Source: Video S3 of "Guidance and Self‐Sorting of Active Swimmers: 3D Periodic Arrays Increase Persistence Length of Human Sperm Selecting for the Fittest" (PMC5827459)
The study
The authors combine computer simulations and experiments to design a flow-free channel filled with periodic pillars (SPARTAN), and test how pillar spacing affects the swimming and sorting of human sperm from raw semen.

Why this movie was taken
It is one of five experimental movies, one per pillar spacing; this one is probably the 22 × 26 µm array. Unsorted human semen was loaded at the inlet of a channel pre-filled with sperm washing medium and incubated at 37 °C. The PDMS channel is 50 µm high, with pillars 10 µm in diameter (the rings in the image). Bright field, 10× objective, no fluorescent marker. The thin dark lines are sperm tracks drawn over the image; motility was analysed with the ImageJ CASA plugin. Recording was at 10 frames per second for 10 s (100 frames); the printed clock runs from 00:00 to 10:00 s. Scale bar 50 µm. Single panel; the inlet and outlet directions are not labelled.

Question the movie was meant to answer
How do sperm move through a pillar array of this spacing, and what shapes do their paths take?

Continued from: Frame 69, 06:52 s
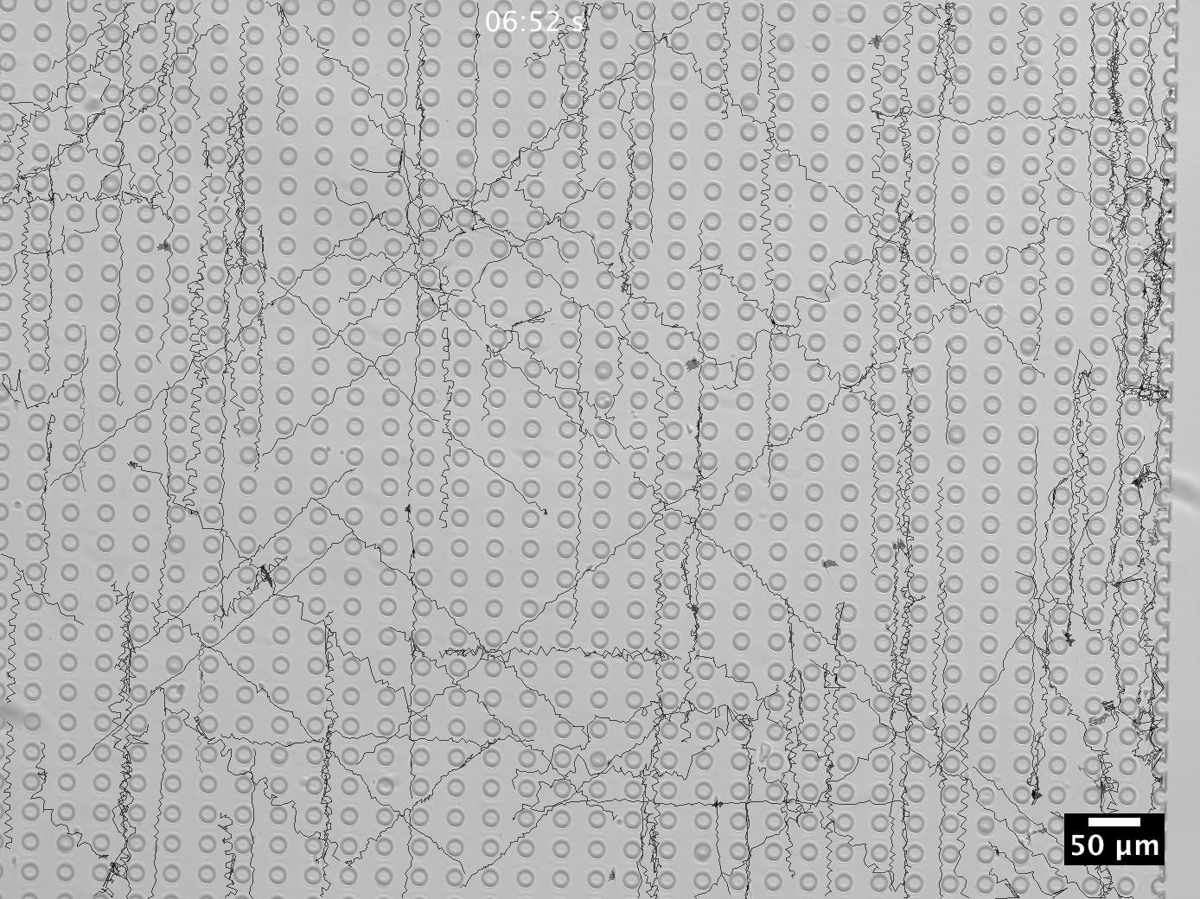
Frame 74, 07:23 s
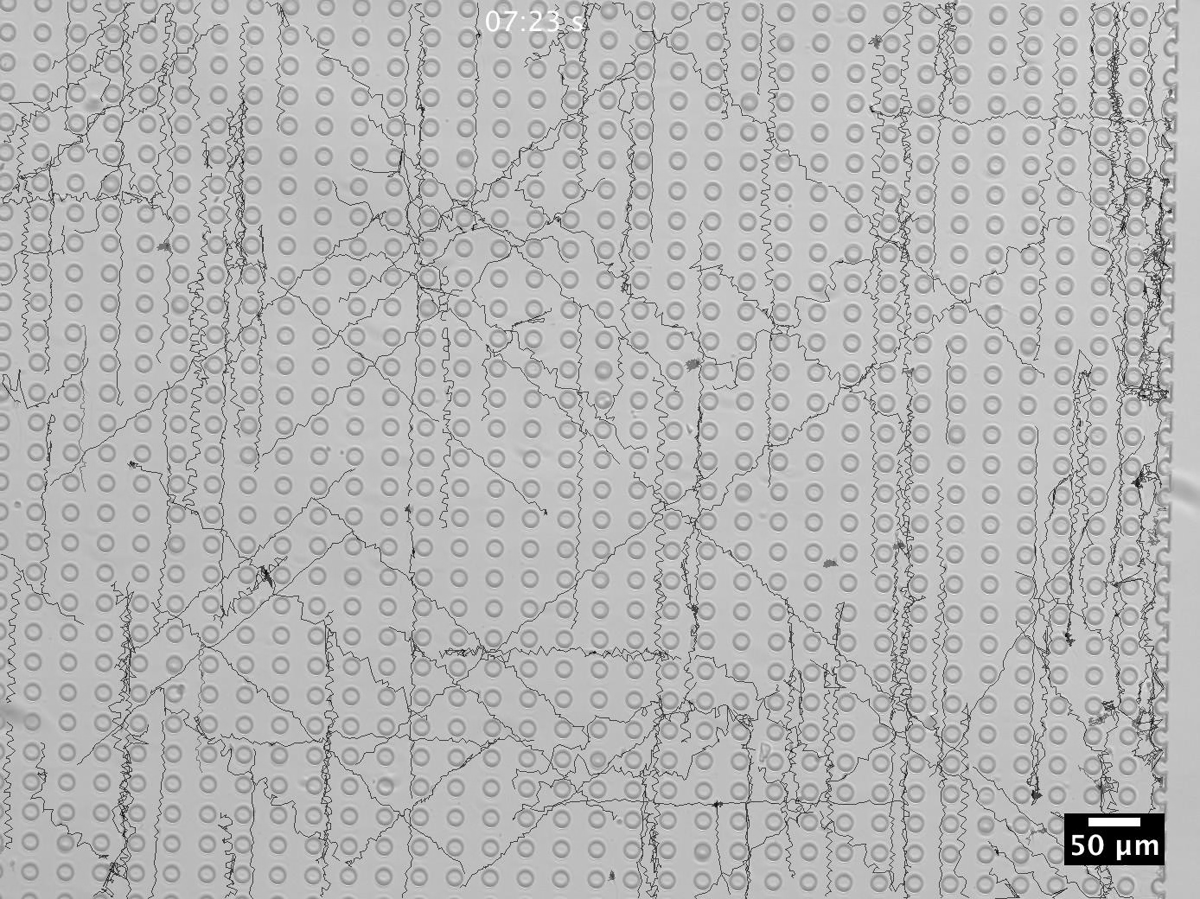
Two sperm meet near the side wall, one travelling across the columns and one along a lane. Their heads come together at a lane crossing and then part within about 0.3 s, each holding its original course. They may have slid past at slightly different depths or touched only briefly. Either way, the encounter did not deflect them, so crossing traffic need not scatter sperm.

The right-angled bends in the drawn diagonal paths are best explained the same way. One sperm now climbs each limb of one bend, and both are heading toward the corner from opposite sides. The bend therefore joins two mirror-image diagonal swimmers and was not made by one cell changing lanes. The diagonals themselves are held steadily, so in this field the lattice seems to stabilise headings more than it redirects them.

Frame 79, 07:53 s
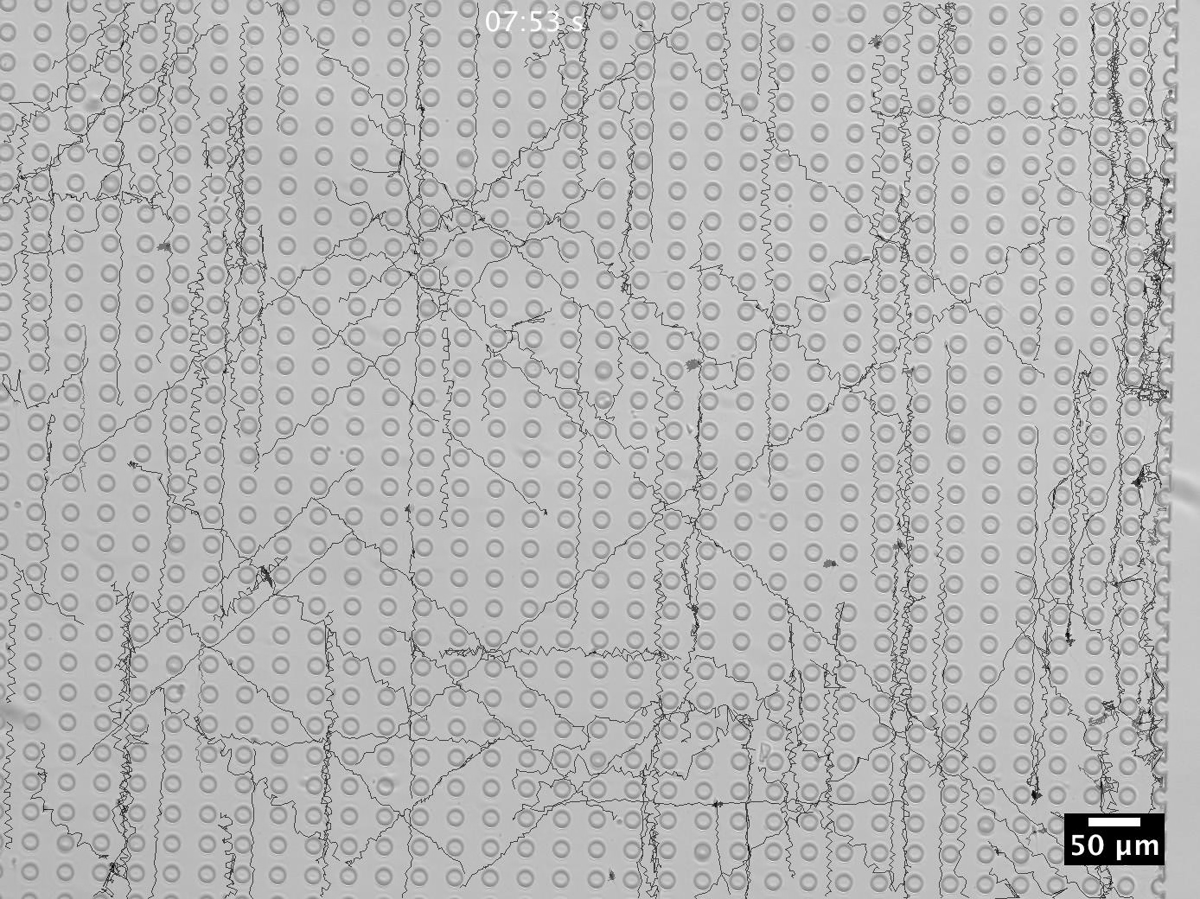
Two sperm meet head-on in a narrow lane across the columns. They close to about a head length and draw level side by side as they begin to pass. In other work, human sperm swimming in opposite directions in channel corners scatter on contact (PMC7299960). Here the 12 µm gap leaves room for two heads abreast.

The route a cell takes could matter for sorting as much as its speed. The side wall runs parallel to the lanes between columns, so those lanes probably follow the channel's long axis, and about 97% of moving sperm advance the same way along it. Diagonal swimmers travel somewhat faster than lane swimmers, about 22 against 18 µm/s, but only about 15 µm/s of that is along the channel. They also drift toward a side wall, so they could help to supply the crowd there while lane swimmers get modestly ahead.

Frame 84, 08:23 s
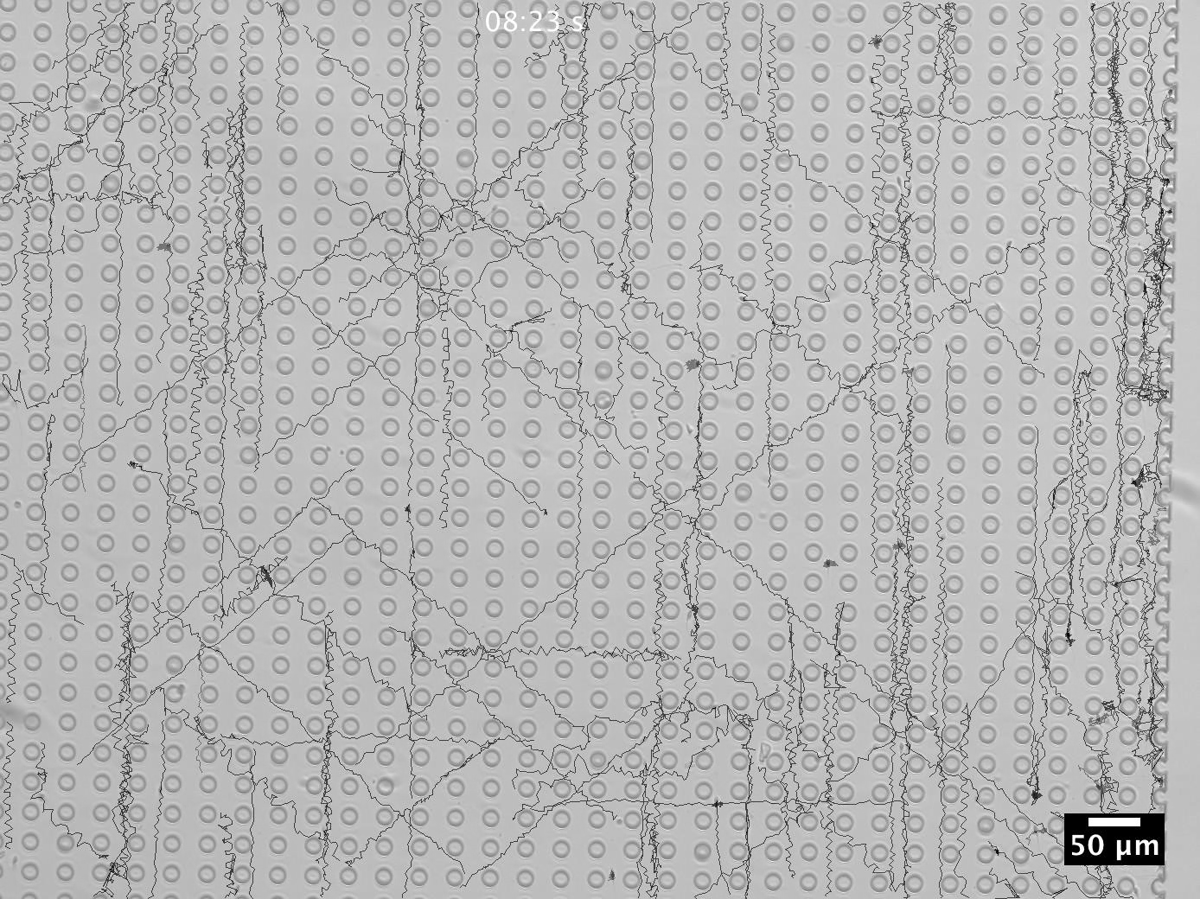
The two sperm that met head-on separate and continue in opposite directions along the same cross lane, so the narrow gap let them pass without turning either one. Near the side wall, the sperm that has crossed the columns since the start reaches the wall and drives into a recess beside another trapped head.

Lane keeping is strict. To stay for 250 µm in a clear gap of about 16 µm, a sperm's average course must lie within roughly 3° of the lane axis. Lane swimmers together covered nearly 10 mm here without a clear change of lane, and almost every cell that could be followed kept its first heading. A free human sperm rarely keeps so exact a line, since small asymmetries in its flagellar beat bend its path. This favours repeated small corrections by the pillars over lucky alignment alone, although sharply turning cells are easier to lose, and only a pillar-free control would separate the two.

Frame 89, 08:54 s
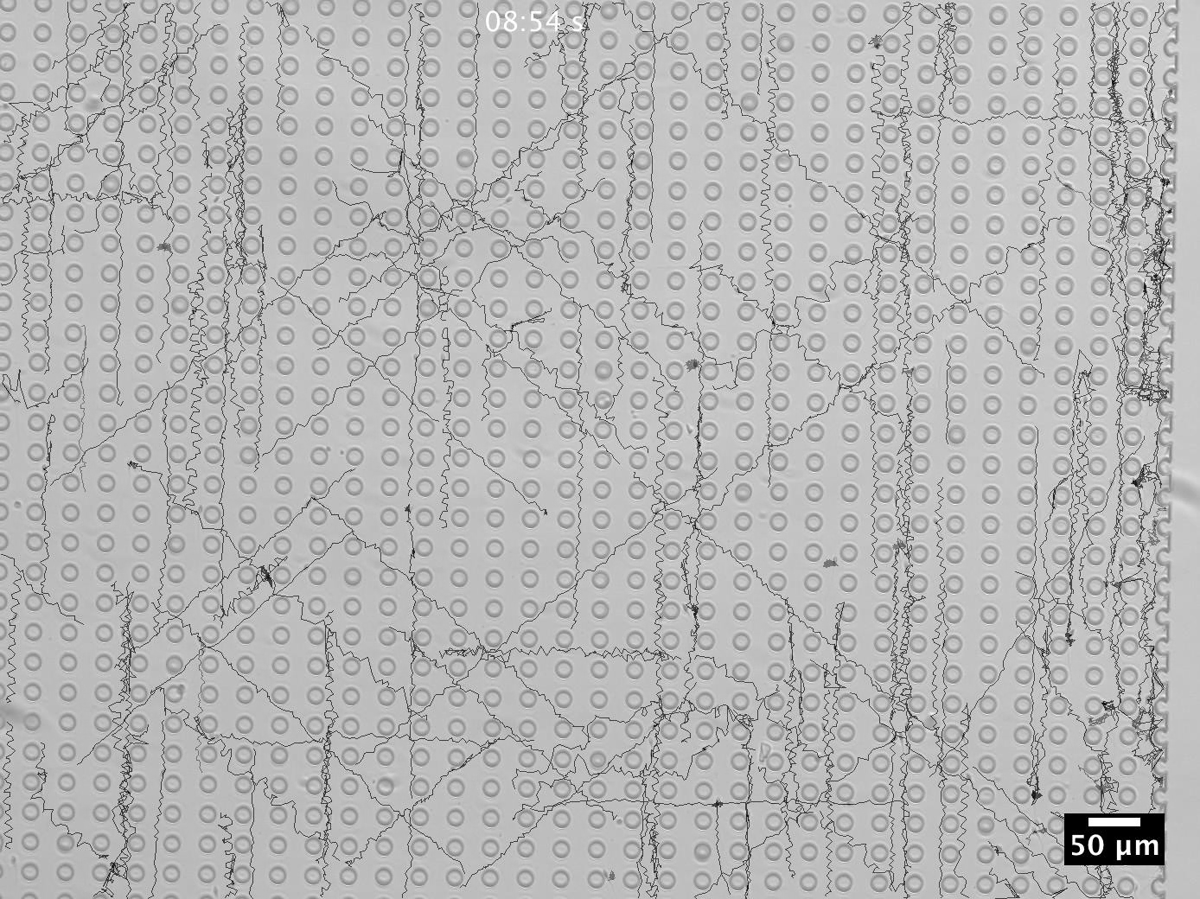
The sperm that swam across the columns stays pressed into its recess in the side wall, so a cell that held a straight cross-channel course for over eight seconds has ended with no further progress. Lane swimmers pass close by without being caught. Heading thus appears to decide a cell's fate at the wall: an end-on approach is trapped, while a parallel one slides past.

Nearly all moving sperm still advance the same way, which the lattice alone cannot produce because its lanes and diagonals look the same in both directions. The simplest reason is that they entered from one end and the array kept them on course. In other work, human sperm also turn upstream in shear flow through passive hydrodynamics (PMC4804285), so a weak residual flow or a gradient of seminal plasma could contribute. Pillar contacts would then set the line each cell follows, and entry or a long-range cue would set its sense.

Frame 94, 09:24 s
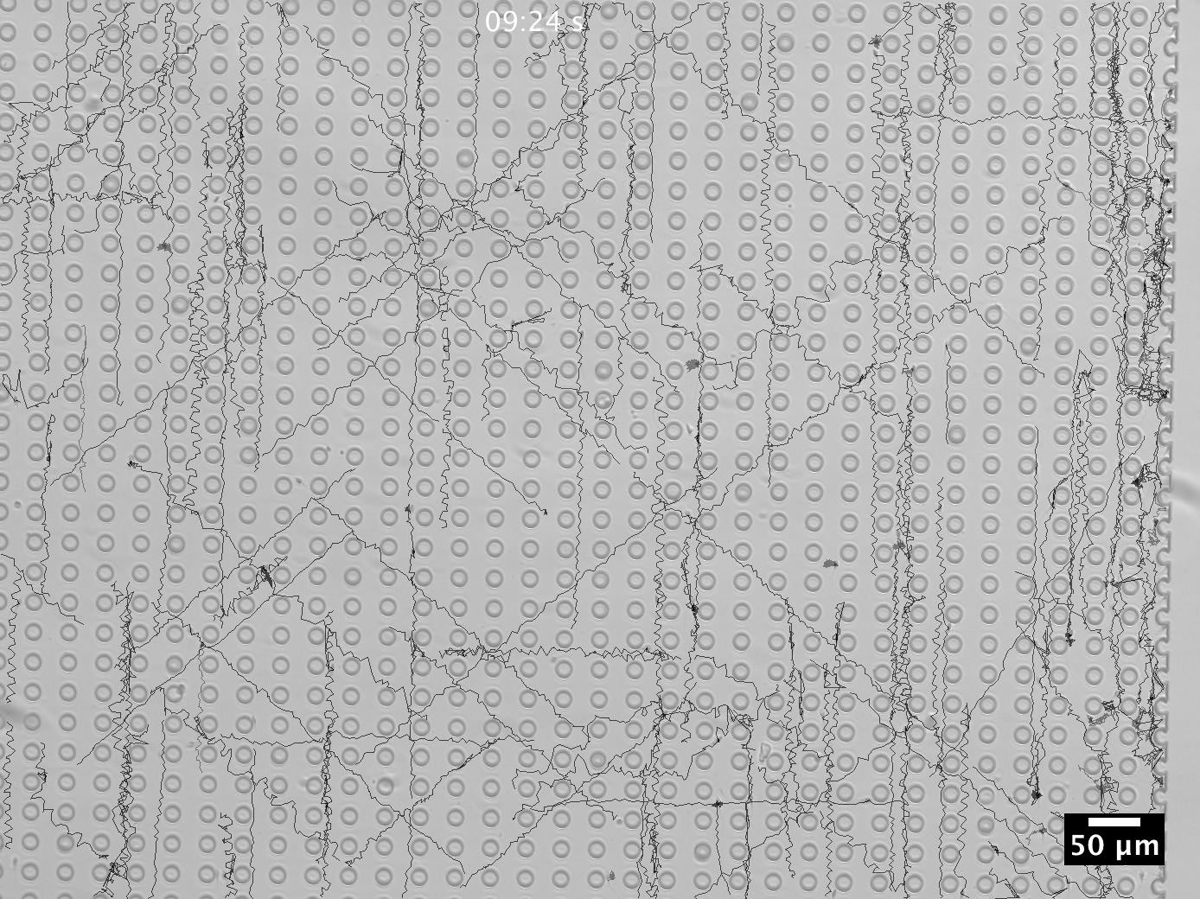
Most sperm in this field are swimming well. Of roughly 130 heads in focus, about a dozen are held long enough to stay in one place, half of them at the side wall. Most of the rest advance, about 95% of them the same way. Many of the held cells still beat, so completely silent sperm are scarce, although an immotile cell hidden under the drawn tracks could be missed.

This mix hints that sorting may have begun before these cells reached the field. Raw semen usually contains many immotile sperm, and in still fluid a sperm with a failed flagellum can only diffuse or sink, which covers very little distance. Cells found well inside the array would therefore mostly have swum there, which makes the field richer in progressive sperm than the loaded sample. The shared direction fits that history. The distance from the inlet is unknown, however, and counting heads here and at the inlet would test it.

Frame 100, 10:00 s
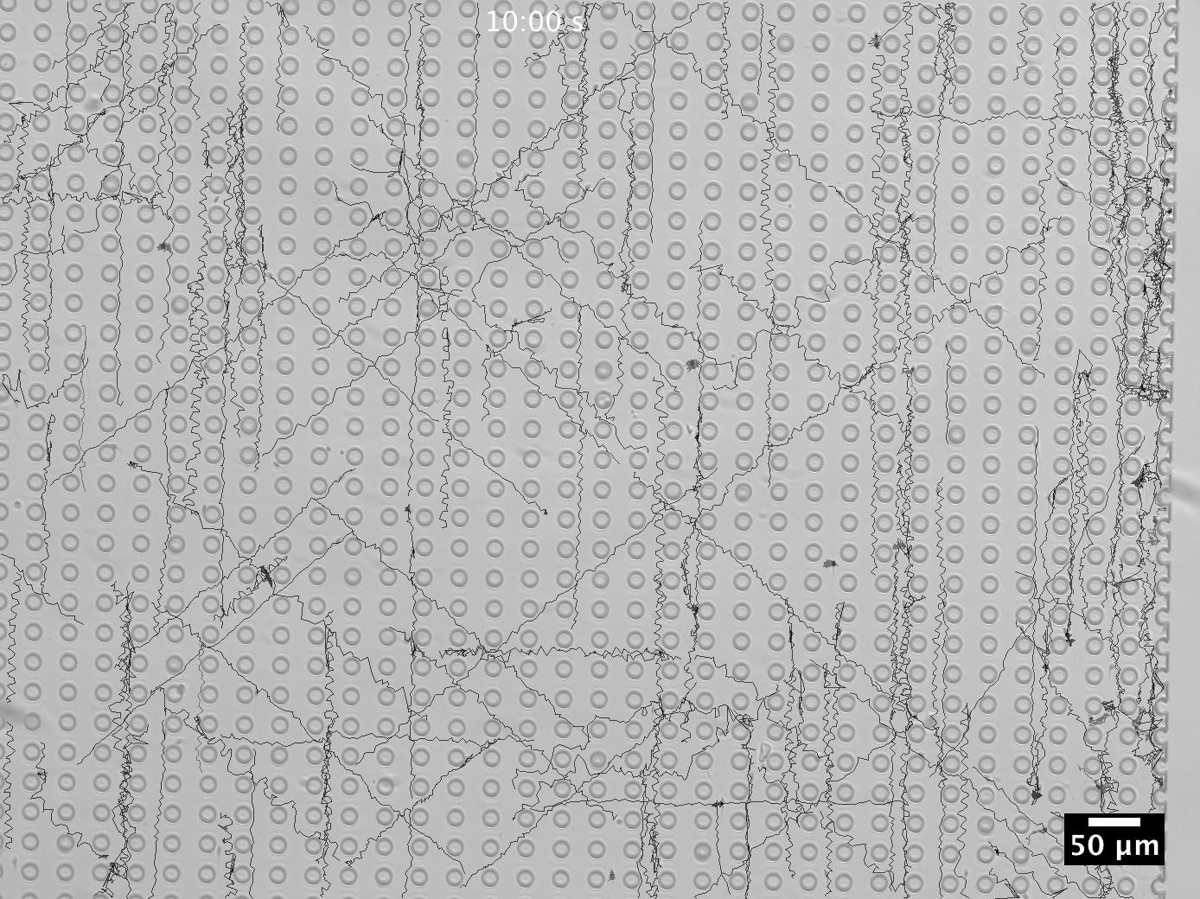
The sperm keep swimming to the end of the recording, with about 96% of moving cells still advancing the same way. The two sperm caught in the open array and those wedged in the wall recesses remain where they stopped, and the drawn tracks, which cover the whole recording, have not changed.

Overall, sperm in this array mostly take straight or zigzag courses between columns, with fewer on the two mirror-image diagonals or straight across, and almost all hold the heading they start with. The likeliest mechanism is a steady flagellar beat supplying thrust while the flanks of successive pillars keep the head on line. Entry angle could contribute, and this movie alone cannot compare spacings.

Where busy lane and diagonal paths meet, tracks bow closely round both sides of one pillar. No single sperm was found to go round a pillar, so such outlines come from different cells passing on each side.

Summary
Human sperm swim in this chamber by flagellar beating against viscous drag, and nearly all of them go the same way. Faint heads with tails can be followed beneath the drawn tracks, which are complete at 00:00 s and do not grow. About 97% of moving sperm advance in one sense along the channel. Most keep to lanes between columns at about 18 µm/s net. Fewer follow two mirror-image diagonals at the lattice angle, at about 22 µm/s, of which about 15 µm/s is along the channel. A few cross the columns. Sizes and speeds use the 22 × 26 µm lattice, because the printed scale bar reads about a third too large. Almost every sperm keeps its first heading. One held sperm breaks free at about 02:20, and others are caught at about 02:40 and 06:10 in the open array and at about 06:00 and 08:20 in recesses of the side wall. Held cells often keep beating, and the dark knots are the drawn record of their wagging.

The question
The movie answers this largely. Sperm move through the array as a one-way stream along a few directions set by the lattice: straight lanes, smooth or stepped diagonals and some cross lanes. Lane swimmers covered nearly 10 mm without a clear change of lane, and about three quarters stayed to one side of mid-lane, close to the pillar flanks. Hairpins and right-angled bends in the drawn tracks come from separate sperm and are not turns. Pillar steering remains an inference, because contacts and forces are not resolved. The outlet is not labelled, so the shared direction is probably, but not certainly, toward it. Sorting efficiency and the effect of this spacing cannot be judged from this movie alone.

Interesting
First, sperm share one direction although the lattice has no preferred sense. Entry from one end followed by strict course-keeping is the simplest reason, but a weak flow or chemical gradient could add to it. I am confident of the direction, not of the cause. Passive beads and a channel loaded from both ends would test it.

Second, lane swimmers skirt one flank of the lane and rarely change lanes. The row of pillars may act as an interrupted wall. The offset is clear, but whether steric contact or hydrodynamics produces it is not. High-speed, high-magnification imaging, with pillar-free and rotated arrays, would separate these.

Third, sperm that swim well can be caught at pillars or in wall recesses, and one held cell swam off again. Capture therefore need not mean a failed flagellum. Concave recesses seem to trap cells arriving end-on while parallel swimmers slide past, but the few events seen make this tentative. A smooth side wall and non-stick coatings would show how much is shape and how much adhesion.

